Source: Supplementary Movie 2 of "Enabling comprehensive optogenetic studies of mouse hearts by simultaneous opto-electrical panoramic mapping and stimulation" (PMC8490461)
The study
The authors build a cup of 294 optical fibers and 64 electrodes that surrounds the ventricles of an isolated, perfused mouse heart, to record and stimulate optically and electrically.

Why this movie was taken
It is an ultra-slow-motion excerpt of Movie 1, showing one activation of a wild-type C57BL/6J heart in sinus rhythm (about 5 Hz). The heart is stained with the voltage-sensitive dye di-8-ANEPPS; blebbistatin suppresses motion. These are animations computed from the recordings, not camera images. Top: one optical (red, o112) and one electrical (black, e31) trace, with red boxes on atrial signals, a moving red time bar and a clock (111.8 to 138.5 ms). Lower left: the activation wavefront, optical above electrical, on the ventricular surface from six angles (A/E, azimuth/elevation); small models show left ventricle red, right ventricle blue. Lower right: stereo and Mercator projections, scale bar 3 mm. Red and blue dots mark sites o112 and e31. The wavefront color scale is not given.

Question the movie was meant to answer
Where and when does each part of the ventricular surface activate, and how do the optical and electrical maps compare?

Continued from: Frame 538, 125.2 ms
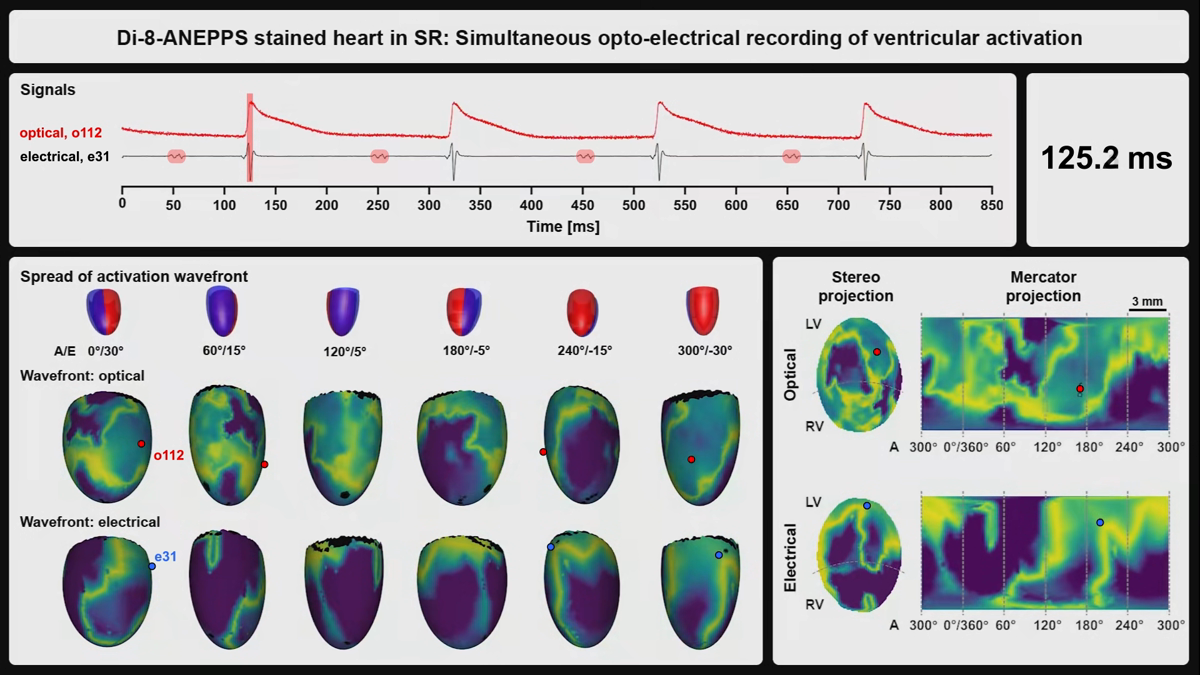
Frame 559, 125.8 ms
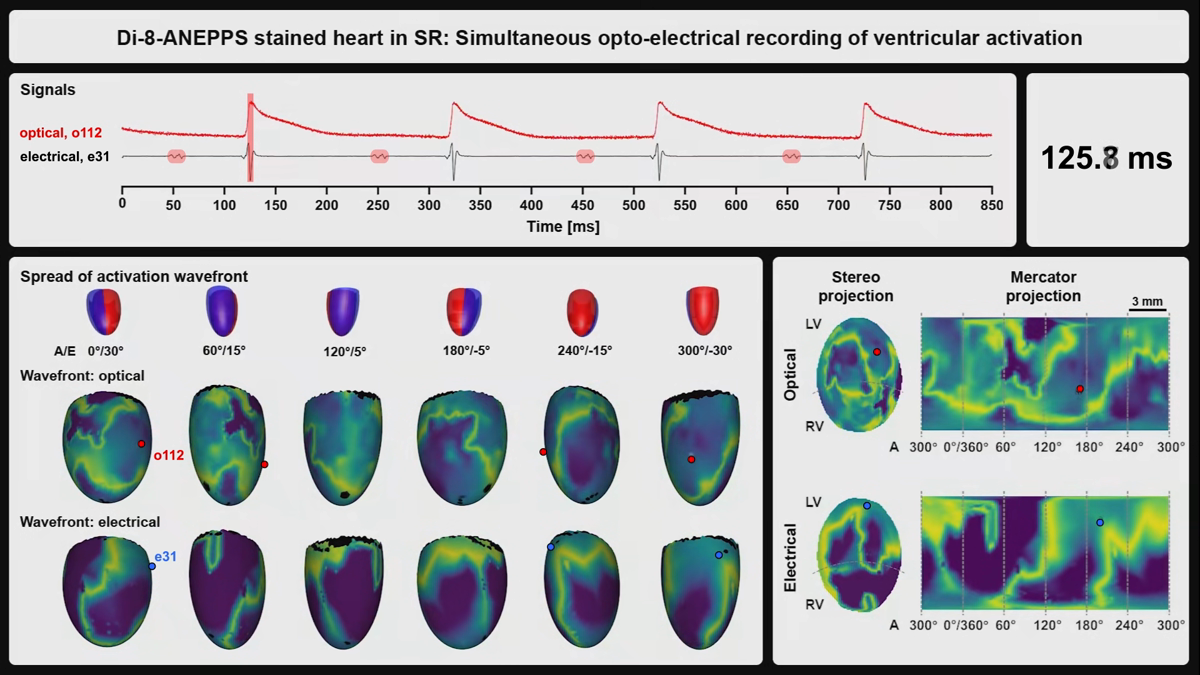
The wave is now closing in on the remaining LV wall, while the early wall around o112 fired more than 2 ms ago. The dye signal begins to rise faintly across much of the quiet LV area, inside its bright rim, so this muscle is still about 2 to 3 ms from activation. Many millimetres approach at nearly the same time, which suggests a wave due to arrive from within the wall. The rim, where muscle activates now, meanwhile creeps in at roughly 0.3 mm/ms over the mid-to-lower wall. That matches ordinary conduction in paced mouse epicardium (PMC3106008), although interpolation between early and late sensors could imitate it.

On the RV, the activating line has reached the lower wall and still heads for the apex. A quiet island near the base persists, so its muscle fires later than its surroundings.

The electrodes agree on the late LV, with an equally faint rise there at the same time. Their early apical LV site is dark, being more than 3 ms past activation. About two thirds of the LV has now fired by either method, but on the RV the figures are nearly 60% optically and about 20% electrically.

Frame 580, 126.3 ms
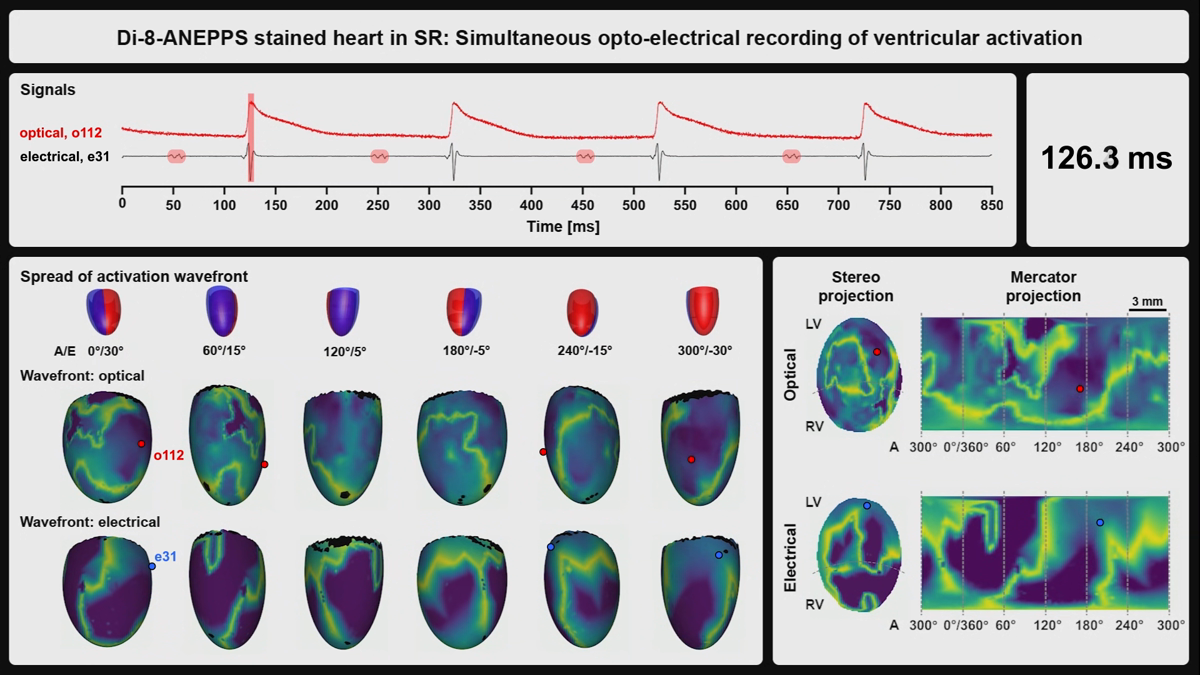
The LV is now split between muscle that has fired and muscle still waiting. Around and just basal to o112 the maps have gone dark because activation there is about 3 ms past, and the o112 trace sits at its peak, so these myocytes are depolarised and probably have mostly inactivated sodium channels. The late LV wall inside the rim continues to brighten and is about 2 ms from activation. The quiet island near the RV base shrinks as the muscle at its edges approaches its own time.

The rim keeps creeping into the late wall by a few tenths of a millimetre over the 0.5 ms. On the RV, the optical line has moved close to the apex, a downward run of well over a millimetre since 124.8 ms.

The electrodes agree on the LV sequence: the early site is finished, the base around e31 is fading, and the late wall is rising at the same pace as in the optical map. About two thirds of the RV has fired optically but only a quarter electrically. The electrical lines at the RV margins lie around a large area that is still waiting.

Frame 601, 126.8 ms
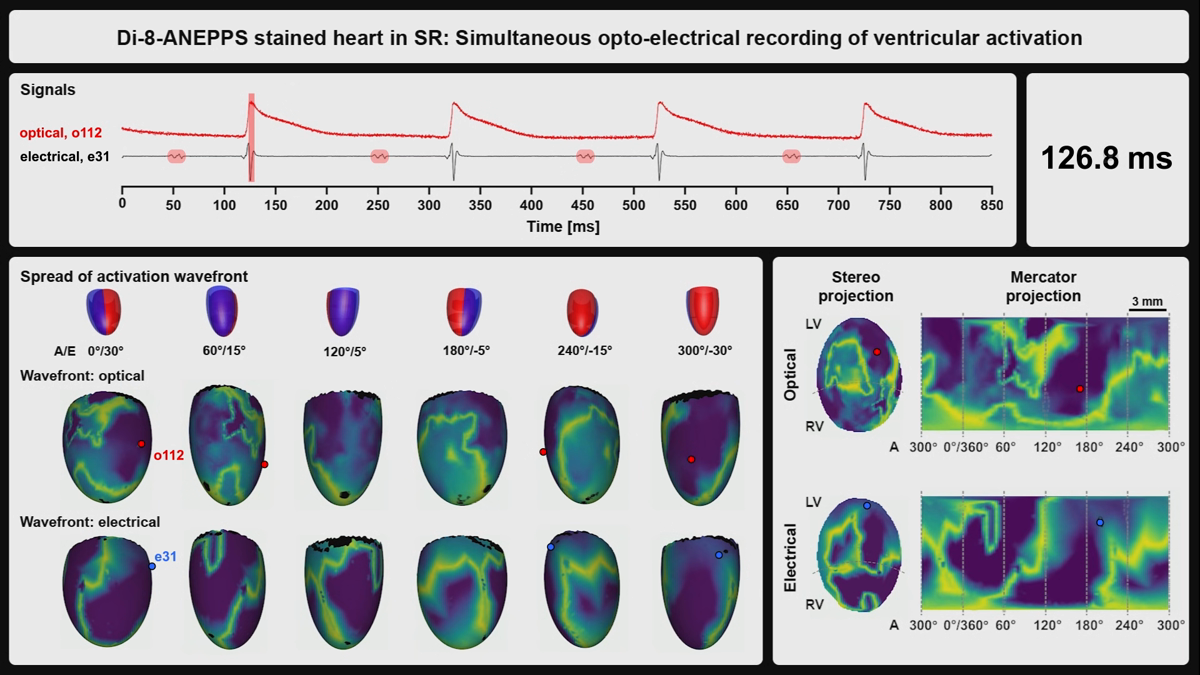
The wave is now reaching the lower RV and the rim of the late LV, with about 70% of the surface activated by the dye's timing. The dark area of fired muscle widens from the LV wall across o112 toward the base, and the o112 trace stays near its peak. The electrodes show the same widening toward e31. Both methods thus place the basal LV after the early wall.

These depolarised myocytes are now normally refractory, so the wave cannot turn back into them. Calcium entering through L-type channels would normally trigger contraction, which blebbistatin blocks here.

The late LV wall is still brightening and about 1.5 ms from activation, equally in both maps. The rim has moved farther into it, at a speed compatible with conduction along the surface. Ahead of this slow edge, the interior approaches its activation nearly together, so two routes probably meet here: slow spread from fired neighbours and a broader arrival from within the wall.

On the RV, the optical line has come down almost to the apex. The electrical map shows the opposite: its activating lines lie near the apex and the borders, with the mid-wall still waiting.

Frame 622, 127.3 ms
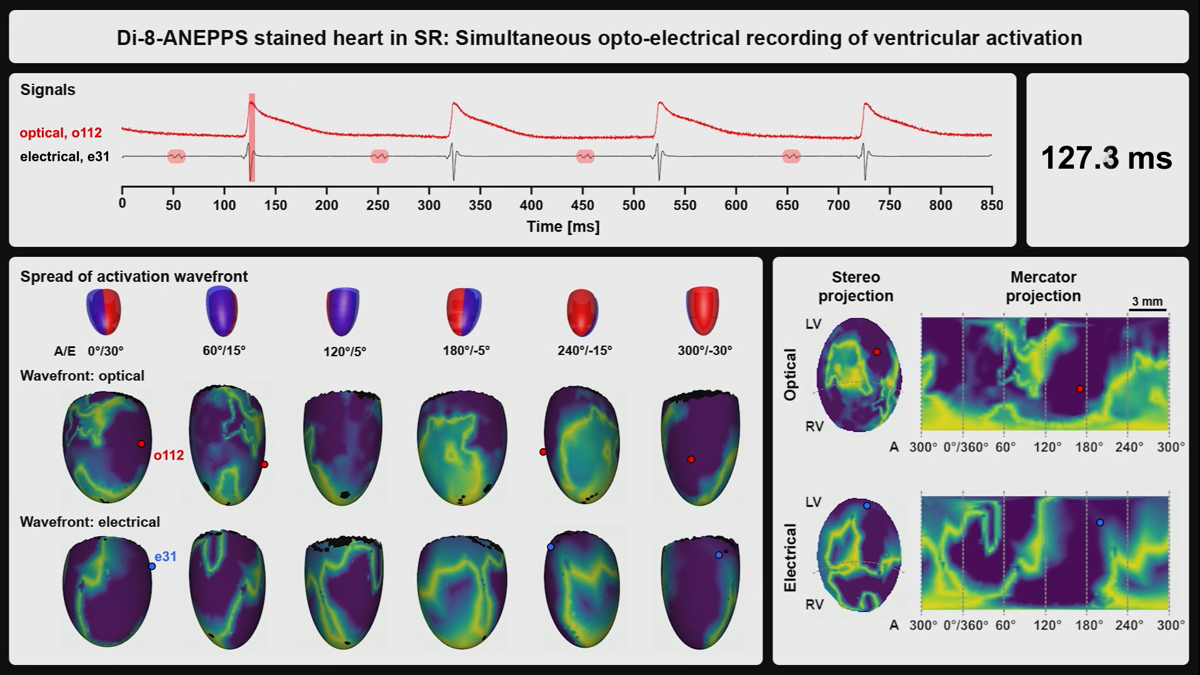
The apex is now activating by the dye's timing, and the remaining LV wall is about 1 ms behind. Over 0.5 ms the dye signal peaks around the apex and climbs in the late LV wall, about 4 ms after the first optical activation. The optical line on the RV has completed its run: from the mid-to-lower wall at 124.8 ms to the apex now, over 2 mm at about 0.9 mm/ms. This is fast for surface conduction alone, so staggered breakthrough from the inner wall probably contributes. The RV wall behind it darkens because it has fired, leaving a late pocket toward its base near the interventricular border.

The electrodes brighten in the late LV wall in step with the optics, within a few tenths of a millisecond. Independent signals agreeing this closely support genuine late activation and make light scatter an unlikely explanation. At the apex itself they disagree: the electrodes time much of it earlier than the dye, by about 1 ms.

The RV remains the main conflict, with nearly 80% fired optically and about 40% electrically.

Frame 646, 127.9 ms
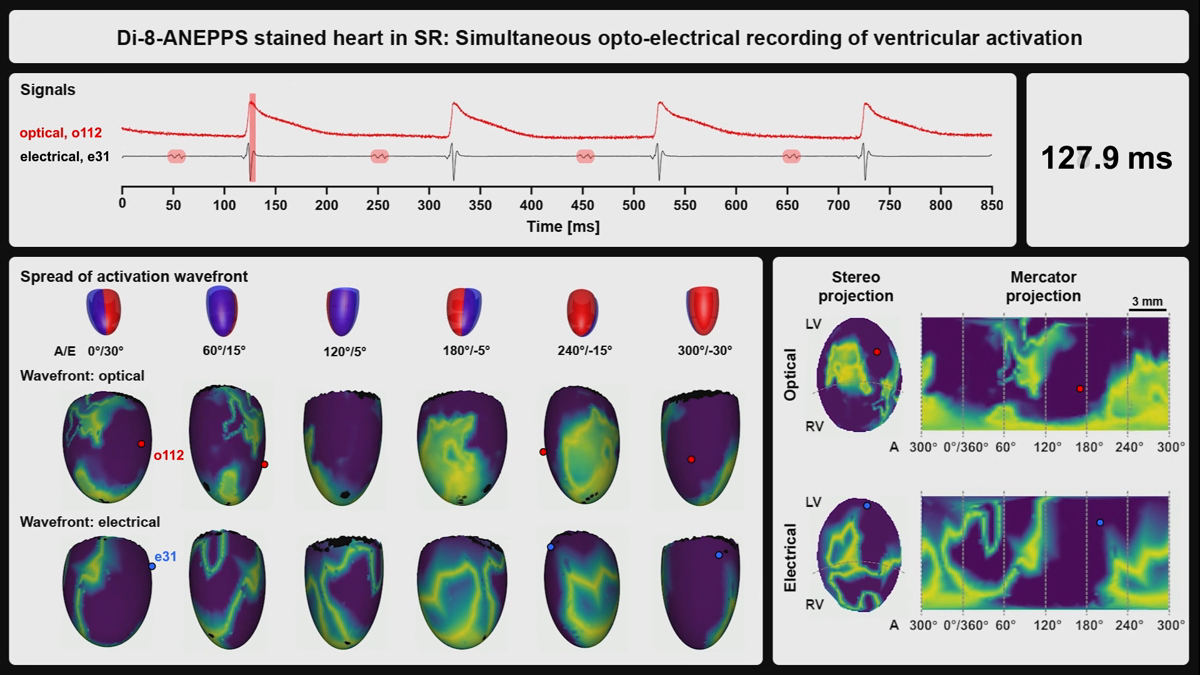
The late LV wall is now on the verge of activating, as the last large territory of the ventricles. Over 0.6 ms the dye signal rises inside the late patch until much of it nearly matches its rim, with one area a little behind. The rim itself moves faster into the patch than before, merging with an interior that is only about half a millisecond from its own activation. These myocytes are therefore probably fed nearly together from within the wall. The muscle around the patch is dark because it has fired. The RV wall is optically almost finished, and its basal pocket is fading in part.

The electrodes brighten equally in the late LV wall and toward the apex. On the RV they tell a different story: a line of activating muscle is leaving the apex and moving up the RV wall toward its middle, while other lines lie along its margins. By the electrodes, about half of the RV has yet to fire, in an area where the dye reported activation some milliseconds ago. A late wave detected only by electrodes, weak contact, or mistimed deflections interpolated between a few sites could each explain this.

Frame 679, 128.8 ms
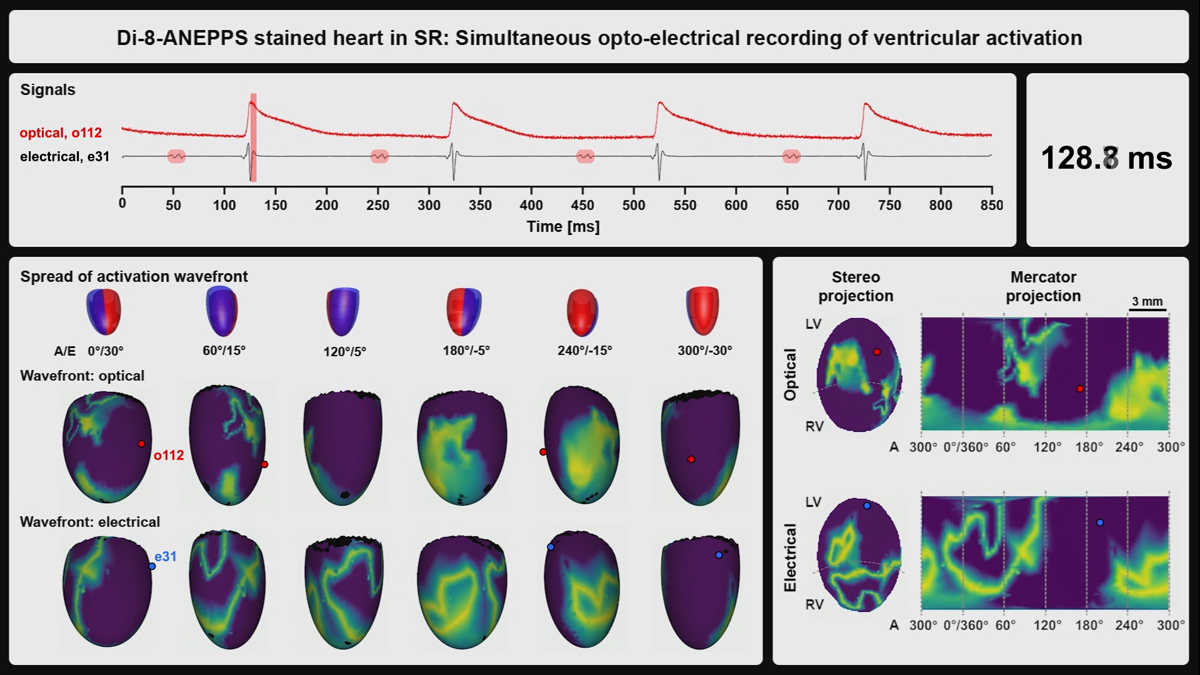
The late LV wall is now activating as one block, about 5.5 ms after the first optical activation. Over 0.9 ms the lagging area catches up, so the dye signal becomes almost uniform across several millimetres, and the old rim disappears into it. This territory fires within about 1 ms, far faster than conduction along the surface could manage, so arrival through the wall is the likely cause. The outer margins and the apical muscle, which fired slightly earlier, are already fading. With this block, about 96% of the surface has activated optically. The pocket near the RV base keeps thinning.

The electrodes agree on the late LV, where the signal also nears its peak, a few tenths of a millisecond behind on average and somewhat more in its lowest part.

On the RV, the electrical lines sharpen and keep moving. The one that left the apex has climbed another half millimetre in 0.9 ms, about normal conduction speed, so it behaves like a travelling front rather than a fixed artefact. Yet the dye is dark there, having reported activation in the opposite direction, from the upper wall toward the apex, several milliseconds earlier.

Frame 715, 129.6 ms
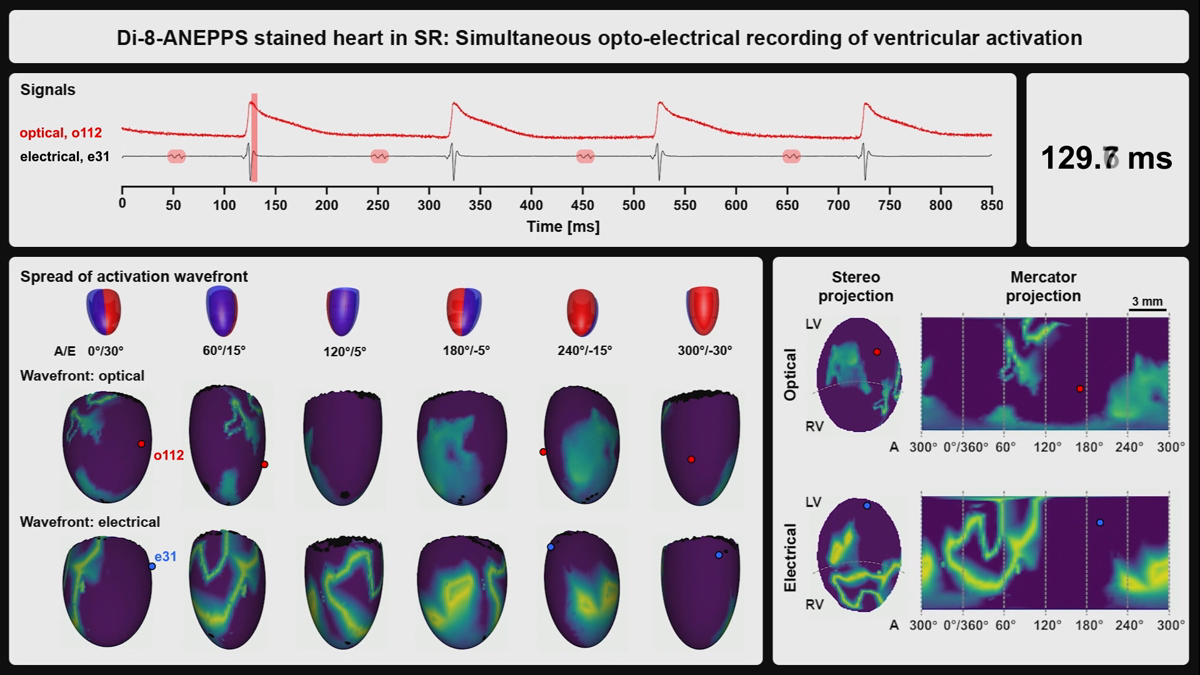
The last large LV territory has now fired, so optical activation is complete except near the RV base. Over 0.8 ms the dye signal drops throughout the late LV wall at nearly the same time, as expected where muscle activated almost synchronously, within about a millisecond of 128.3 ms. Its cells should now be near peak voltage. The pocket near the RV base and border fades more slowly because it contains later muscle.

The electrodes are finishing the same territory. Most of it has just passed its peak, and the last part, toward the apex, is activating now, up to about 1 ms after the dye. Electrical timing led optical at the early apical LV wall but trails slightly here, so no single delay relates the methods. Light pooling deeper, earlier-firing layers could explain the late lag, but not the early lead.

On the RV, the electrical front continues its climb from the apex, another 0.4 mm, and a second one advances from the border side, so the unfired area is shrinking toward the RV mid-wall. About a third of the RV is still waiting by this measure, whereas the dye leaves only a few percent.

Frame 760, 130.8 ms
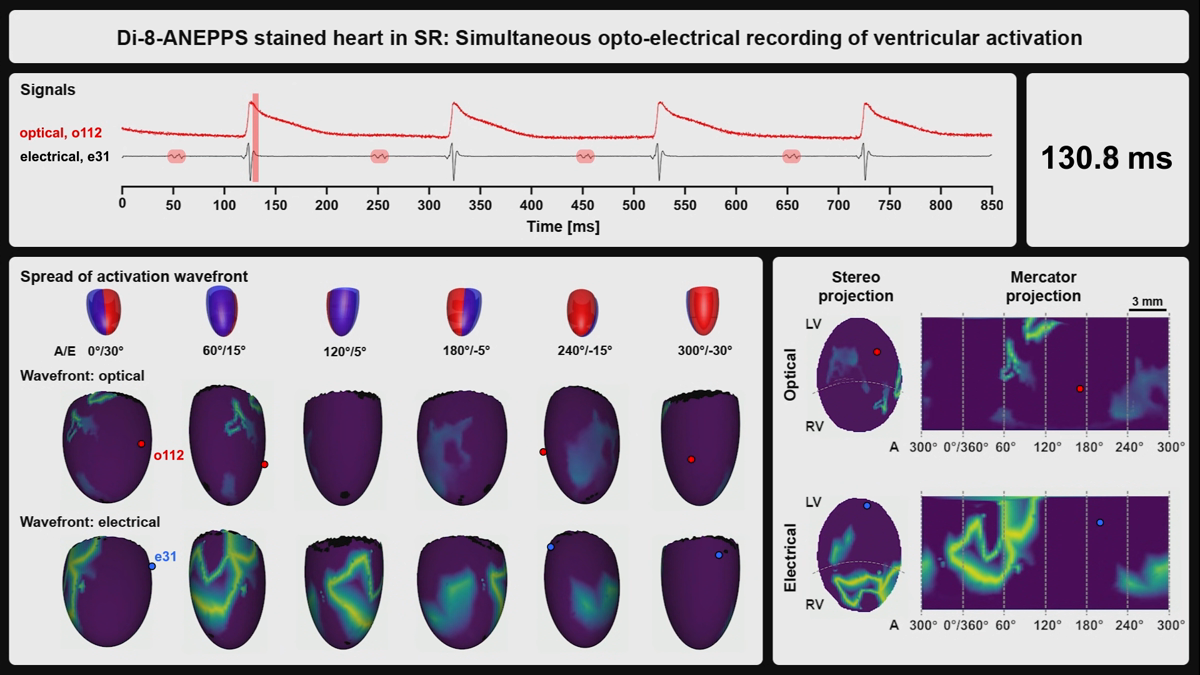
The LV free wall has now activated by both measures, leaving late muscle at the base near one interventricular border and, for the electrodes, in the RV mid-wall. Over 1.2 ms the dye signal fades across the late LV wall and apex together, since both fired more than a millisecond ago. Electrical activity there fades a little later, with its remainder toward the apex.

A small optical pocket lies on the upper RV wall beside the border, and another at the basal edge of the same border is still brightening, so it has not yet fired. The electrodes also strengthen at this basal edge, so both methods now point to late activation there. In sheep, the epicardium of the RV outflow tract activates after the free walls (PMC12259691), and a similar late base is possible here, although the exact region is not identified.

The electrical fronts keep converging on the RV mid-wall: the one from the apex has climbed nearly 2 mm since 127.9 ms, at more than 0.5 mm/ms. That is what a real wave would do, but the dye timed the same wall at about 124.4 ms, over 6 ms earlier, so the two cannot both describe the same layer of muscle.

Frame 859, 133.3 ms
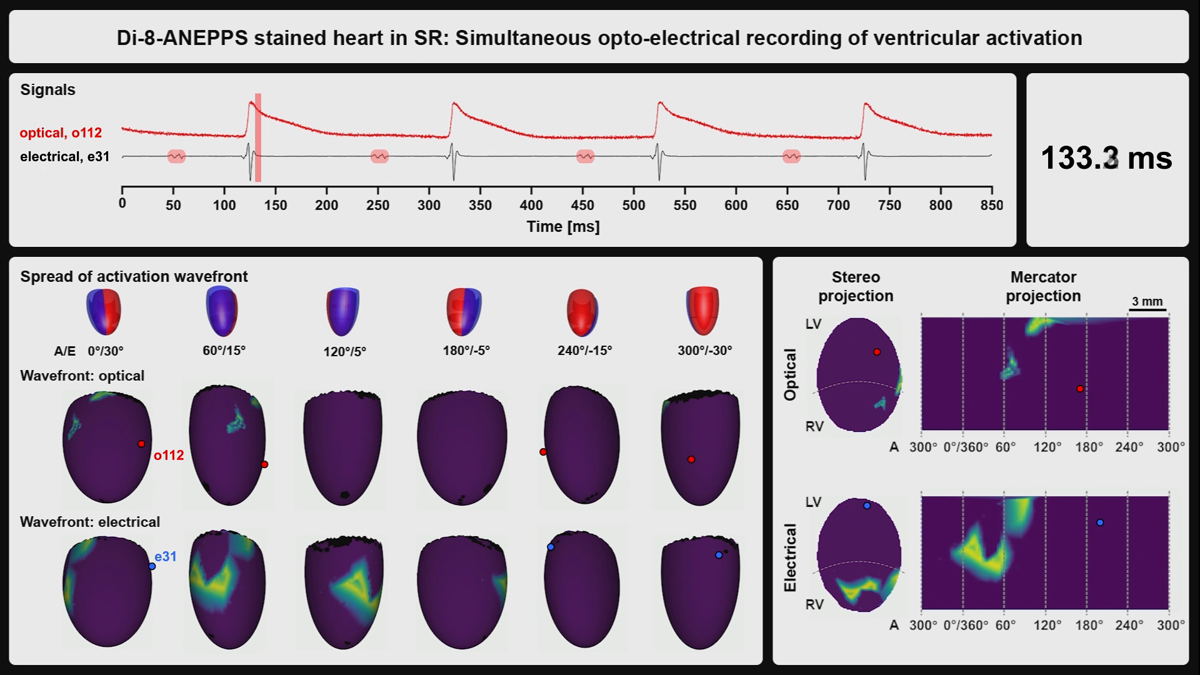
The last muscle on either map is now activating, and almost all of the LV fired some milliseconds ago. The late LV signal is gone by about 132 ms optically and 1 ms later electrically, which is the display's roughly 3 ms tail after activation. At o112 the trace has fallen by about a quarter from its peak, so those cells have begun repolarising, in mice normally through a fast transient outward potassium current.

Optically, two small pockets remain. The one at the basal edge straddles the interventricular border and is at its peak now, about 10 ms after the first optical activation, with a faint film along the adjoining LV base. The other, on the upper RV wall, is shrinking. The electrodes already finished the basal border, within about 2 ms of the dye, so late activation there has support from both.

On the RV, the electrical fronts have closed in on the mid-wall and meet there at about this time. The main one ran nearly 4 mm from the apex in 6 ms, about 0.6 mm/ms, a plausible conduction speed. Because the dye timed this wall some 9 ms earlier, a deep or poorly coupled late layer, weak electrode contact, or mistimed deflections remain possible; the movie cannot decide.

